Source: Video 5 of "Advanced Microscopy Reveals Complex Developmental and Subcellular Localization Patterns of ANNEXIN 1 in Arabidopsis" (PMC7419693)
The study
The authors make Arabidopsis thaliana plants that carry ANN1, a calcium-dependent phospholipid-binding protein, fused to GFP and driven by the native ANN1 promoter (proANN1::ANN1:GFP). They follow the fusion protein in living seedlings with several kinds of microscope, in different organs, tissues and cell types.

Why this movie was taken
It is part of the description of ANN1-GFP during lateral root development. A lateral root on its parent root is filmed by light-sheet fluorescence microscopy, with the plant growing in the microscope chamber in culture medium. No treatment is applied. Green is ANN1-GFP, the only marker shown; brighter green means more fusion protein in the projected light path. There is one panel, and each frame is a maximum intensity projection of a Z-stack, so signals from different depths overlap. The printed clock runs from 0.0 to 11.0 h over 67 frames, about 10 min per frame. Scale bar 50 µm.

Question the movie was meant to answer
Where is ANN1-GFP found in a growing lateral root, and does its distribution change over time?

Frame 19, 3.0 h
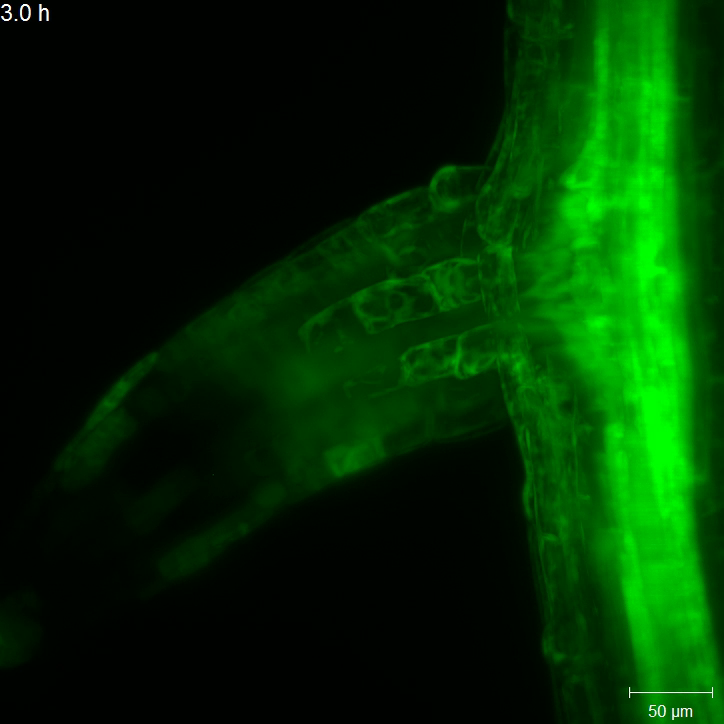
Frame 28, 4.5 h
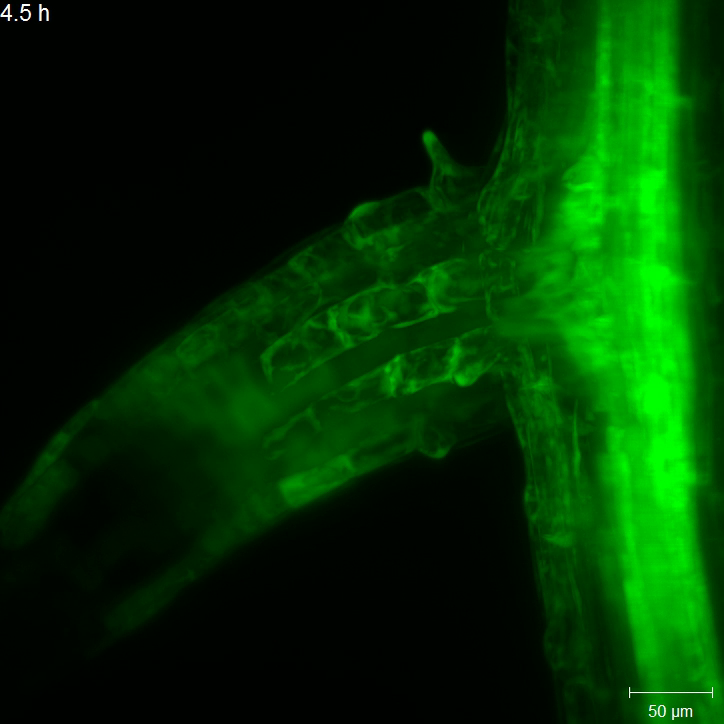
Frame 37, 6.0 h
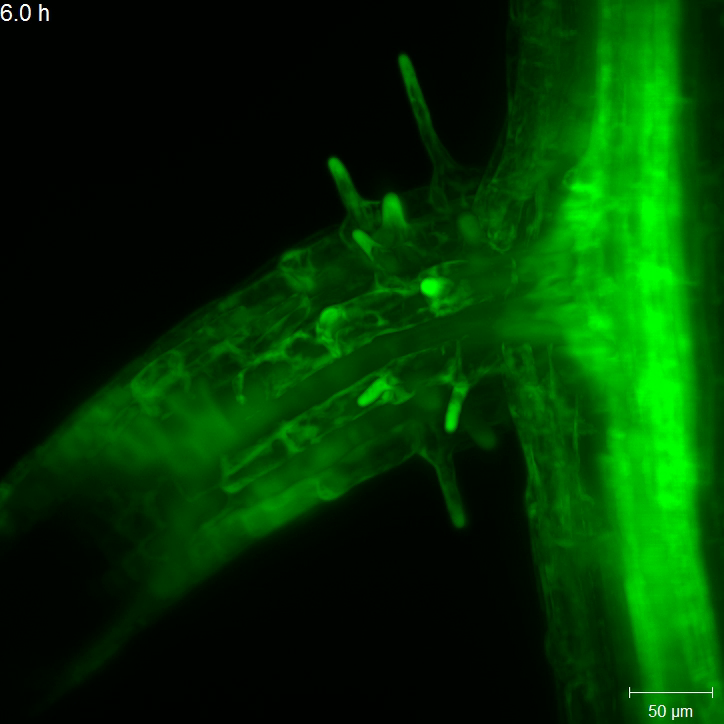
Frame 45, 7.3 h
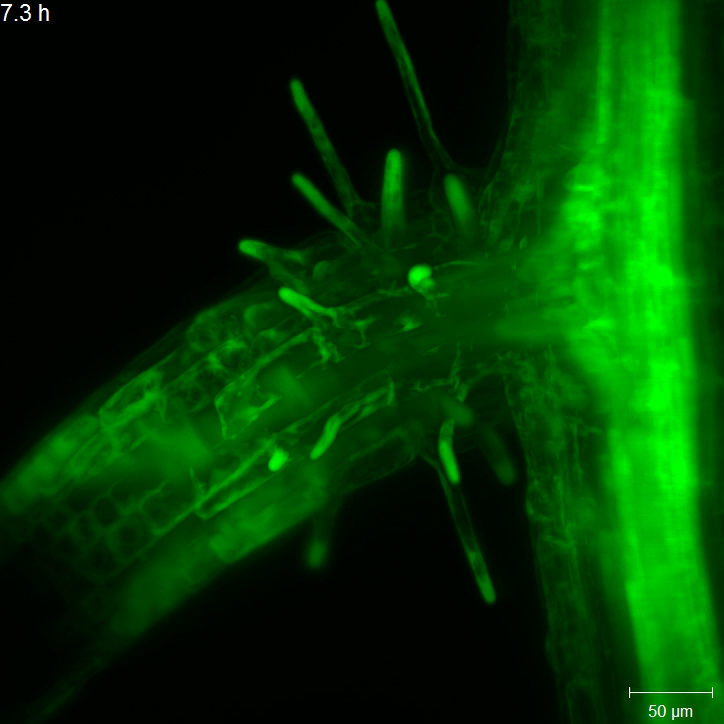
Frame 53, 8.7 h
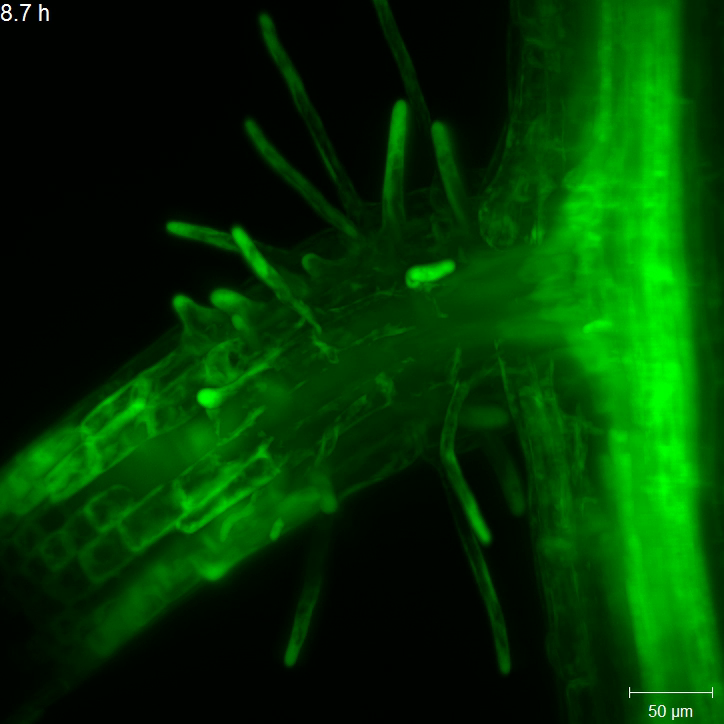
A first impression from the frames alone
Cell-body ANN1-GFP may be transient: hair cells brighten before hair initiation, then lose their label as their hairs grow. Seen: the basal cells have strong outlines and strands at about 2.5-5.5 h. From about 7 h the same basal stretch becomes smooth and dim with only fragments of outline, while strong outlines now lie farther tipward. Labelled hairs still project from the dim zone. Notes and summary stress the rise and the emptying of hair shanks, not this loss from the cell body. Inference: cytoplasm and ANN1 may move from body to hair, or expression may be a pulse around hair initiation that travels tipward. Main alternative: the camera-facing surface drifts out of the imaged depth, which the joint flicker of two hairs makes plausible.

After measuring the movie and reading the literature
Hair cells dim as their root hairs grow
In a young side root, the cells that make root hairs light up with the protein annexin 1 and then become dim while the new hairs stay bright; the paper already reports and measures this for the main root.

The first reader saw hair-forming cells at the base of a young lateral root light up and later go dim while their hairs stood out. The pixels support this in 4 of 4 cells measured, all in one root. The cause cannot be tested here: there is no second marker, no raw stack and no photoconversion.

In the two camera-facing files, outlines and strands are strong at about frames 20-36 and mostly gone by frame 52. Sharp structure in 3 of 3 bodies fell about five- to sevenfold, to the level of the non-hair strip, although one partly recovered in the last frame. Mean intensity shows the loss clearly in only 1 of these 3, probably because blurred inner tissue dominates. The sharp zone moved tipward. The parent root dimmed by about 15%.

The main doubt was that the front surface had left the imaged volume. A flank cell seen in profile, with its outer wall still in view, lost about half of its parent-normalised signal. An automatic edge measure disagreed; checking it showed that it had locked onto a crossing hair. The event also repeats in the primary root, in 4 of 4 cells measured. In Video 4 one body fell from 132 to 51 in 140 min, against 47 to 34 next to it, while the hair region gained light and body plus hair did not decline. In Video 3 three bodies fell by just over half by frame 35, against about a quarter for a non-hair strip; one rose again in the last frame. Video 2 agrees by eye. Clipping may still exaggerate the loss in the front files.

The best reading is that labelled cytoplasm concentrates in the bulge and hair as the body becomes vacuolated. Transfer is inferred: the light budget comes from one cell and projected maxima. Late dimming of hair shanks leaves room for falling expression or turnover as well, and nothing here separates annexin from cytoplasm in general.

This is not new. The abstract says that accumulation in hairs is accompanied by decreased abundance in trichoblasts. Figure 2E shows bright hairs on dim bodies. Supplementary Figure 5 shows before and after and plots the halving, from about 4.8 to 2.4 x10^4 units, read by the authors as relocation. Figure 5 stops before the lateral root makes hairs, so the movie adds only the organ and the timing, which the authors' statement that the emerging lateral root resembles the primary root leads one to expect. A light-sheet study of PLDα1 reports similar enrichment in trichoblasts and hair tips. The finding is real, correctly seen and already reported.

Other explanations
1. Camera-facing surface leaves the imaged depth. For: loss in A-C is nearly complete; raw stacks are absent. Against: sharp wall fragments and hair bases persist to frame 67; flank cell D dims in profile with its outer wall in view (1 cell); Videos 3-4 repeat the loss with cells in view. May exaggerate A-C; about 10% as the main cause.

2. Bleaching or display change. For: about 15% parent loss, and about 25% loss in the Video 3 and 4 controls. Against: bodies lose much more, and tipward cells brighten in the same frames. About 2%.

3. Expression pulse followed by turnover, or dilution by cell growth. For: hair shanks also dim late; Video 3 bodies are already falling at frames 14-20; source Figure 2D shows dimmer trichoblasts past the elongation zone. Against: in the one cell with a light budget, the hair gains while the body loses and the total does not fall. About 13% as the main cause, more as a contributor.

4. A general cytoplasm effect rather than an annexin effect: compatible with the best explanation. Supplementary Figure 3I-J shows free GFP at bulges, but only as stills, so it does not decide.

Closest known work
PMC7419693 (opened; source paper) is the nearest: same line, same event, quantified in the primary root. Left over: the lateral root as the organ (4 cells in 1 root) and the timing of successive cells.
PMC5877115 (opened): PLDα1-YFP by light-sheet is stronger in trichoblasts before and during hair formation and accumulates in hair tips; the passages read do not report loss from the cell body.
PMC10299790 (opened): SIMK in alfalfa root hairs; no match for trichoblast or bulge.
PMC3500288 (not opened; abstract only): AtGH9C1 expression starts before bulge formation and continues in elongating hairs.

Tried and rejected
Mean intensity per body in the front files: shows the loss clearly in only 1 of 3 cells; set aside because inner-tissue blur dominates. First flank ROI at frames 36-48: contaminated by crossing hairs; remeasured in clear subregions. Automatic outer-edge profile: showed no fall; a check shows that it locks onto a crossing hair. The oval, hollow camera-facing hair as a sign of stack clipping: inconclusive, since other hairs also hollow out late. Global registration of the parent root: unstable along its long axis, not used for tracking.

